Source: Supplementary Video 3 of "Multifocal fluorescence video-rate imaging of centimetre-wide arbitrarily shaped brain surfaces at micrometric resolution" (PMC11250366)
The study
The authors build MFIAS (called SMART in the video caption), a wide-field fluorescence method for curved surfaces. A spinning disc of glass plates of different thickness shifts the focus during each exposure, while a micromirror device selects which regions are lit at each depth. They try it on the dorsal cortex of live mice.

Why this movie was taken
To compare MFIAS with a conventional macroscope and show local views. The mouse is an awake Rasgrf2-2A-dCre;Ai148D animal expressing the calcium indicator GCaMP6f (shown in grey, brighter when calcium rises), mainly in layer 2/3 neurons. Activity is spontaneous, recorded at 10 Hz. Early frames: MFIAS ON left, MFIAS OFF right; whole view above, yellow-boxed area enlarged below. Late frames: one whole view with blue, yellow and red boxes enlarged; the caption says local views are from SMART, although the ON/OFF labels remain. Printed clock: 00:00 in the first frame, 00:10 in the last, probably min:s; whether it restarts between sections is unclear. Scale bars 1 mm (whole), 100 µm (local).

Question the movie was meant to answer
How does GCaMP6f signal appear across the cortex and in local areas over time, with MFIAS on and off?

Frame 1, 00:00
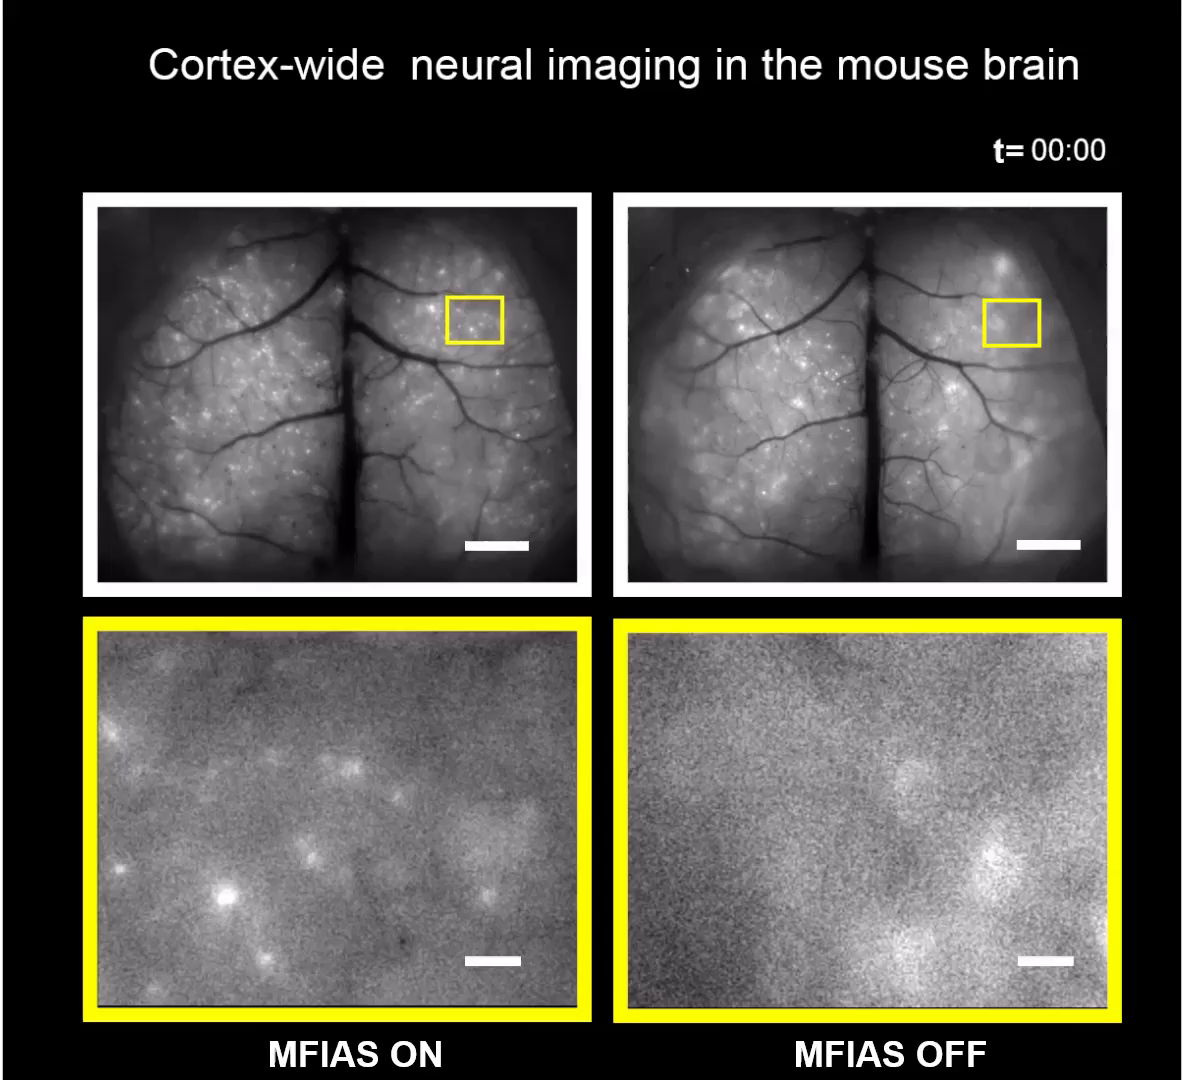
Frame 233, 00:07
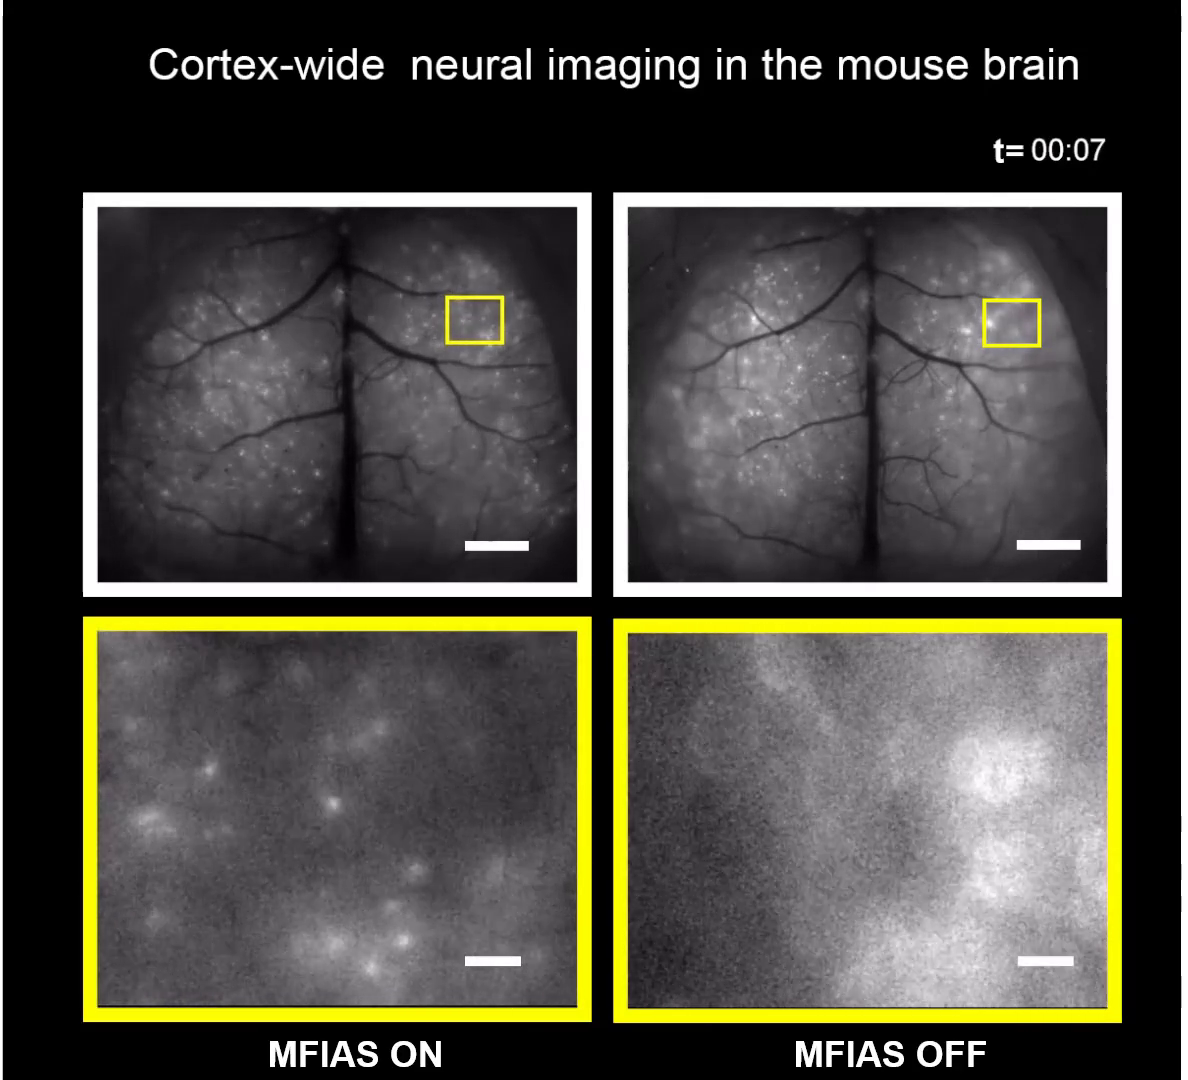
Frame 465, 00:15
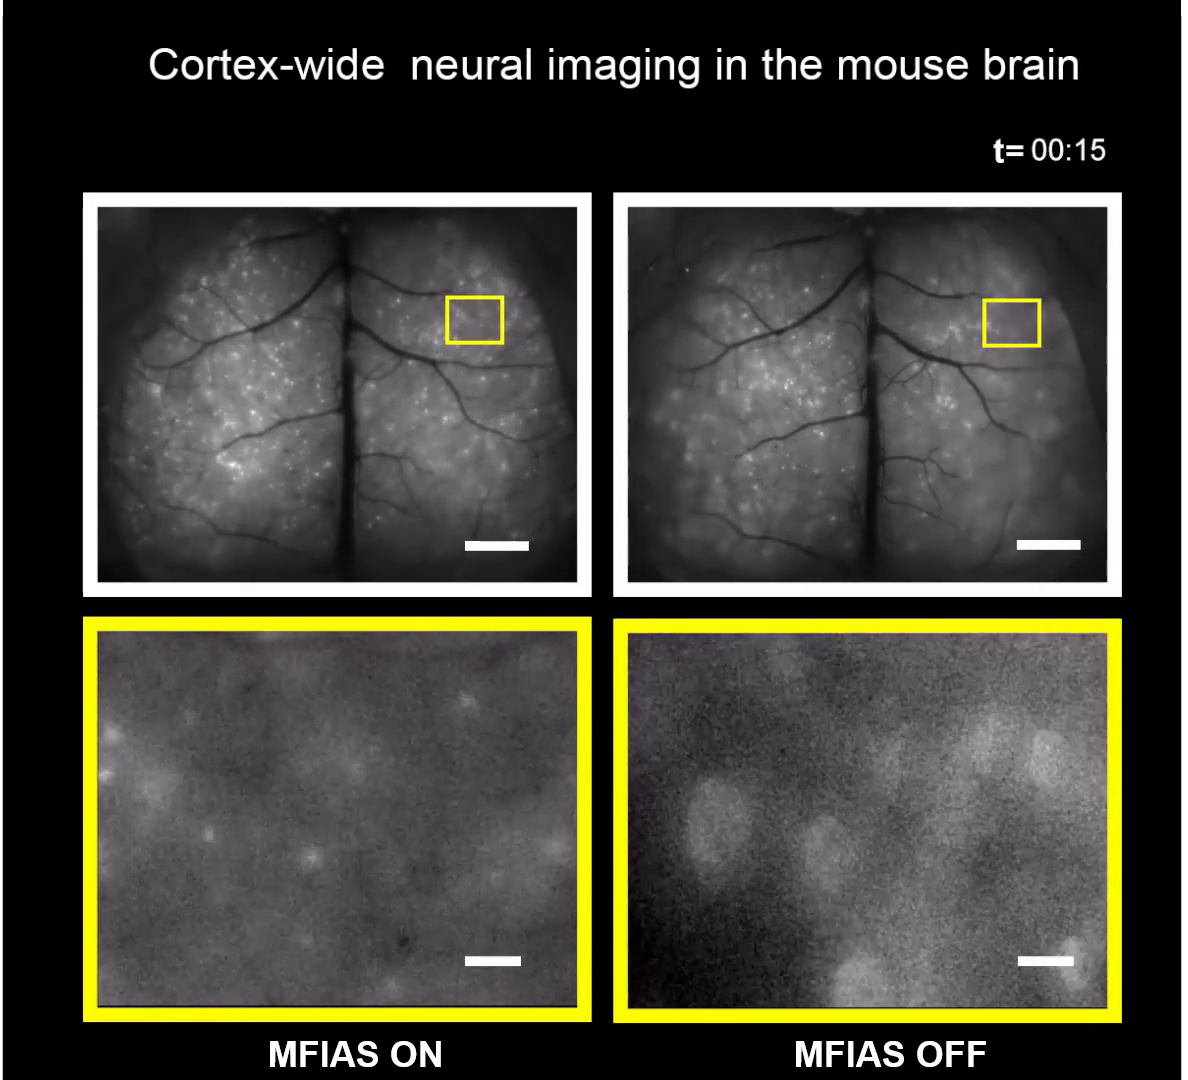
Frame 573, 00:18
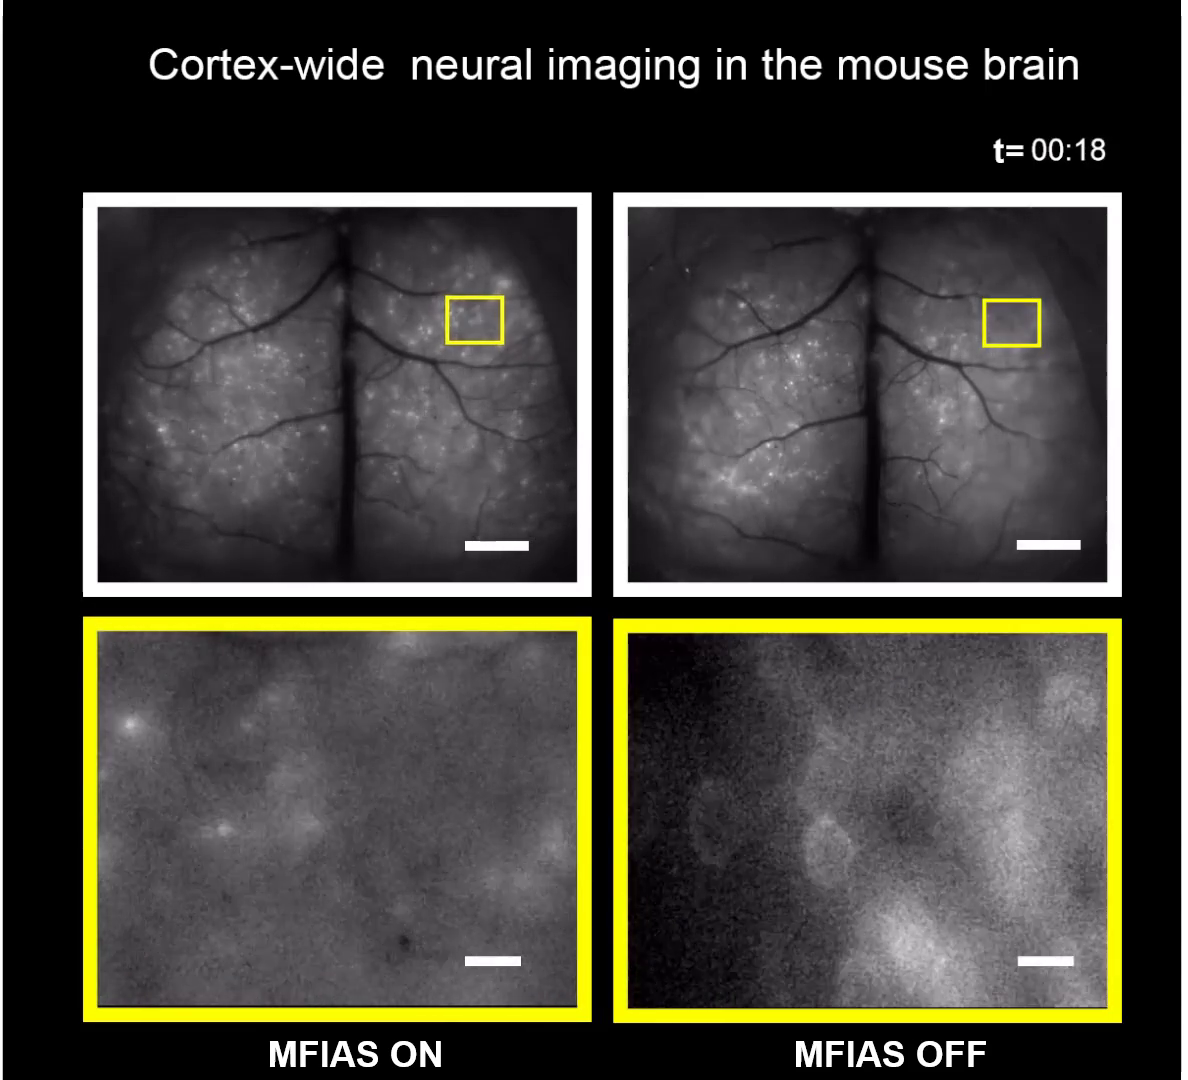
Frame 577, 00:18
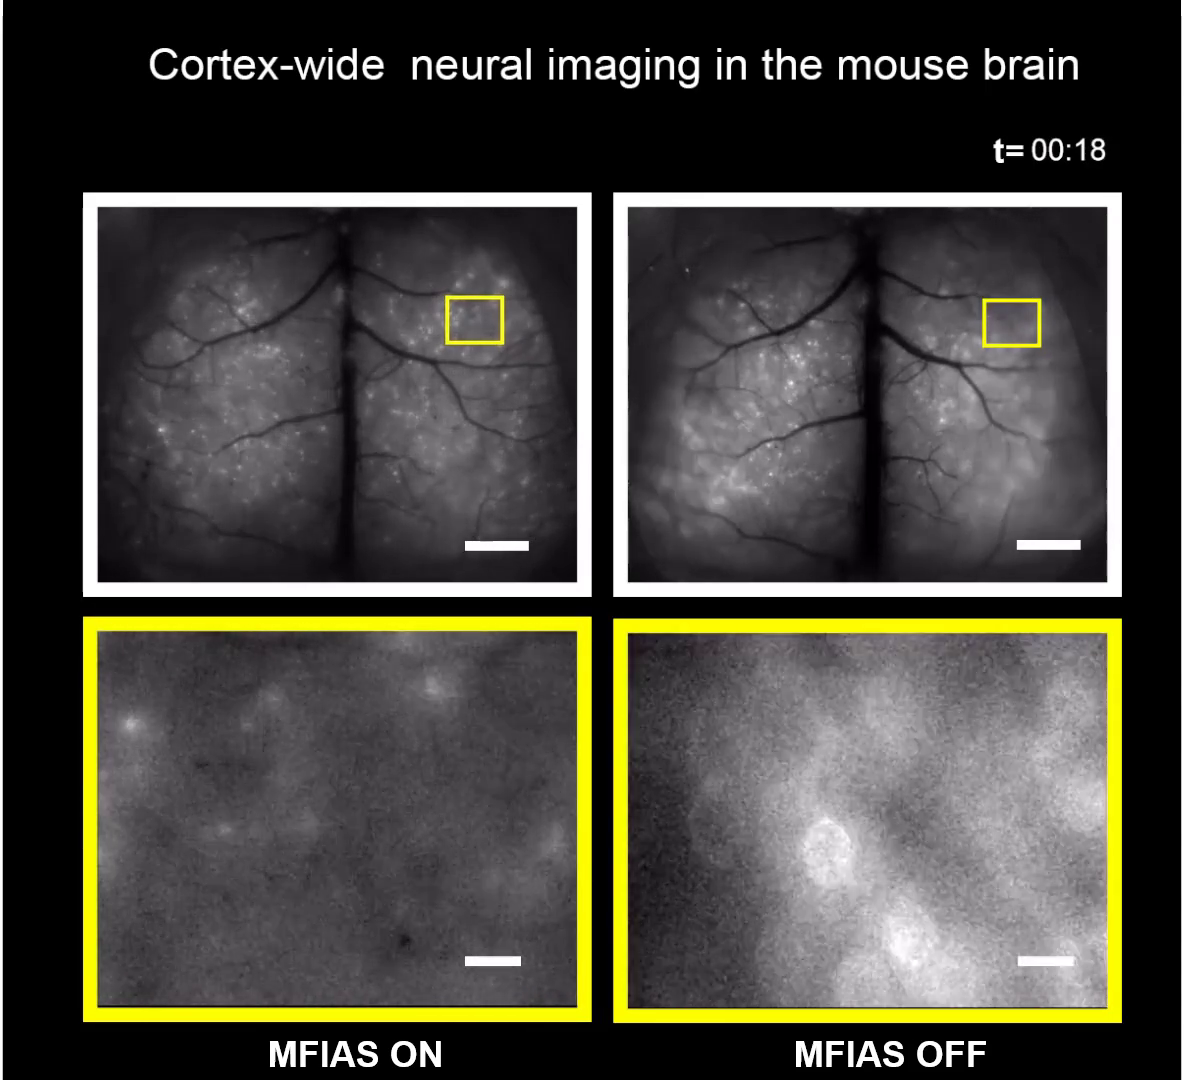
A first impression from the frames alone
Dark spots appear to sit where neurons light at other times. The notes read small dark spots as possible penetrating vessels. By eye, three of them lie within about one source width of a neuron that is bright at another time. (1) The dark dot near the posterior edge of the ON box at 00:00, 00:01 and 00:18 coincides with a neuron lit around 00:07, 00:35-00:36, 00:41 and 00:46-00:48. (2) A dark disc in the centre of the OFF area around 00:06-00:08 and 00:18 has about the size of a defocused neuron and lies where a disc or ring is lit from 00:27 to 00:37. (3) A dark dot in the closing medial area at 00:00-00:03 is replaced by a bright neuron at 00:05 and is dark again by 00:10. A vessel should not turn into a cell. Either the display has a temporal baseline subtracted, leaving negative ghosts of silent neurons, or quiet somata really are darker than active neuropil. Other dark spots stay fixed and never light, so there may be two kinds. If subtraction is the cause, rings and apparent baseline in the OFF area need reinterpreting. Positions were judged from small panels.

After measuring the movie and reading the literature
Dark spots are ghosts of subtracted active neurons
Some of the black dots in this brain movie mark busy neurons that are quiet at that moment, and they probably look black because each pixel's average brightness over the recording was largely subtracted before display.

No raw frames or vessel label were available, so the cause below is inferred from displayed pixels; the coincidence itself is measured.

Neurons expressing GCaMP6f should brighten when active and fade into the background when quiet. Here some become black dots instead. The first reader's observation is correct: the named ON dot swings from about -25 units of local contrast to +96, and at five of five ON sites checked the dark and bright centres agree within 1.4 pixels, with mirror-image shapes. In the four in-focus panels 66 of 149 dark spots lie within 4 pixels of a neuron that lights at another time, against about 3% by chance. The medial dot matches more loosely (9.8 pixels). The OFF disc fits at 00:18 but only partly at 00:06-08.

The likely cause is display processing. If average brightness is subtracted, a busy neuron must look dark when it rests, and busier cells must look darker. In the ON panel, 80 neurons have nearly equal mean contrast over the 49-s clip (sd 1.4); the same cells with shuffled floors give about 6, never below 4.28. Using separate halves of the clip, 14 of the 26 most active neurons are abnormally dark when quiet, against 2 of the 26 least active. Darkness in the first 10 s predicts later activity in four of four panels (rho -0.34 to -0.68). Of 26 neurons that fire only after 5 s, 22 are already darker than typical tissue, which argues against a rolling filter.

The closing section replays the first 10 s of the same recording. Of five round dark dots silent there, four clearly light later. The 31 elongated or weak marks do not differ from control tissue, so two kinds are plausible; vessels are untested.

Limits: only 17 of 80 ON neurons become clearly dark. Means are not perfectly equal (+2.2 against -0.4 at controls), so subtraction is incomplete or the window differs. Control positions show a weaker version of the same link (rho -0.25), and the OFF panel is no stronger (-0.30), so the OFF case is weakly supported. All panels are one recording of one mouse, and Video 4 gave no clean control.

The paper says its neural images come from a background-subtracted sequence, and its supplement says silent neurons go undetected, but the caption does not mention subtraction. A mean-image baseline in a displayed movie is already in print, as is mean subtraction in related work.

Consequence: in the in-focus panels, round black dots and quiet baselines should not be read as low calcium or vessels. A caution, not new biology.

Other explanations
Quiet somata are really darker than neuropil (about 4%). For: size and position fit; a link between resting level and later activity could be biological. Against: it does not predict near-equal time-means or convergence only over the whole clip, and 2 of 26 little-active neurons are dark against 14 of 26 busy ones. Not excluded without raw frames.

Vessels beside neurons (about 2% for spots that light up). Against: centres coincide within 0-1.4 px at five of five sites. For dark marks that never light, vessel or unlabelled tissue remains likely but is untested.

Rolling baseline or temporal high-pass filter (about 4%). The soma-detection filter in the Methods is of this kind. Against: 22 of 26 late-firing neurons are dark before their first event and floors persist across halves.

Minimum projection, or a short or calibration-scan baseline (about 5%). The supplement uses a minimum projection for its 2p data. Against: a minimum should not leave cells below their surroundings, and a short reference should not equalise means over the whole clip.

Spatial-filter or compression rings (<1%). These would fall around sources, not on their centres.

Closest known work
Nearest: PMC5507494 (dentate granule cells, widefield; opened). Its movie is displayed as (F-F0)/F0 with F0 the mean image of the entire movie. Same: whole-movie mean baseline in a displayed movie. Differs: divides by F0; dark quiet cells not discussed in the passages read.

PMC10172132 (DeepWonder; opened): Tsinghua widefield imaging of the same mouse cross; 'The input raw videos were mean subtracted'. Same: the likely operation. Differs: for network training; no dark ghosts in the passages read.

PMC9205633 (Minian; opened): subtracts the minimum projection. Same purpose, different statistic.

PMC8815790 (TUnCaT; opened): subtracts a median baseline or median image; no ghosts in the passages read.

PMC7472150 (ghosts in moving-object detection; listed in a check, not opened).

Left as new: only that this particular published movie carries such ghosts. No new principle.

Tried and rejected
Template matching of panels to the whole view failed for red and blue, and a first box-based alignment failed; both were replaced by trace-correlation alignment (a check stopped with a memory error after yellow). Correlations of floor with standard deviation or mean are partly circular and not relied on; floor against mean in a check was near zero in ON and positive elsewhere. OFF grid: floor/activity slope -0.61 with mean spread 3.0 close to floor spread 3.3, cross-half rho -0.30: weak. Video 4 control inconclusive. A photon-noise test of the offset was not run because compression makes pixel noise unreliable.

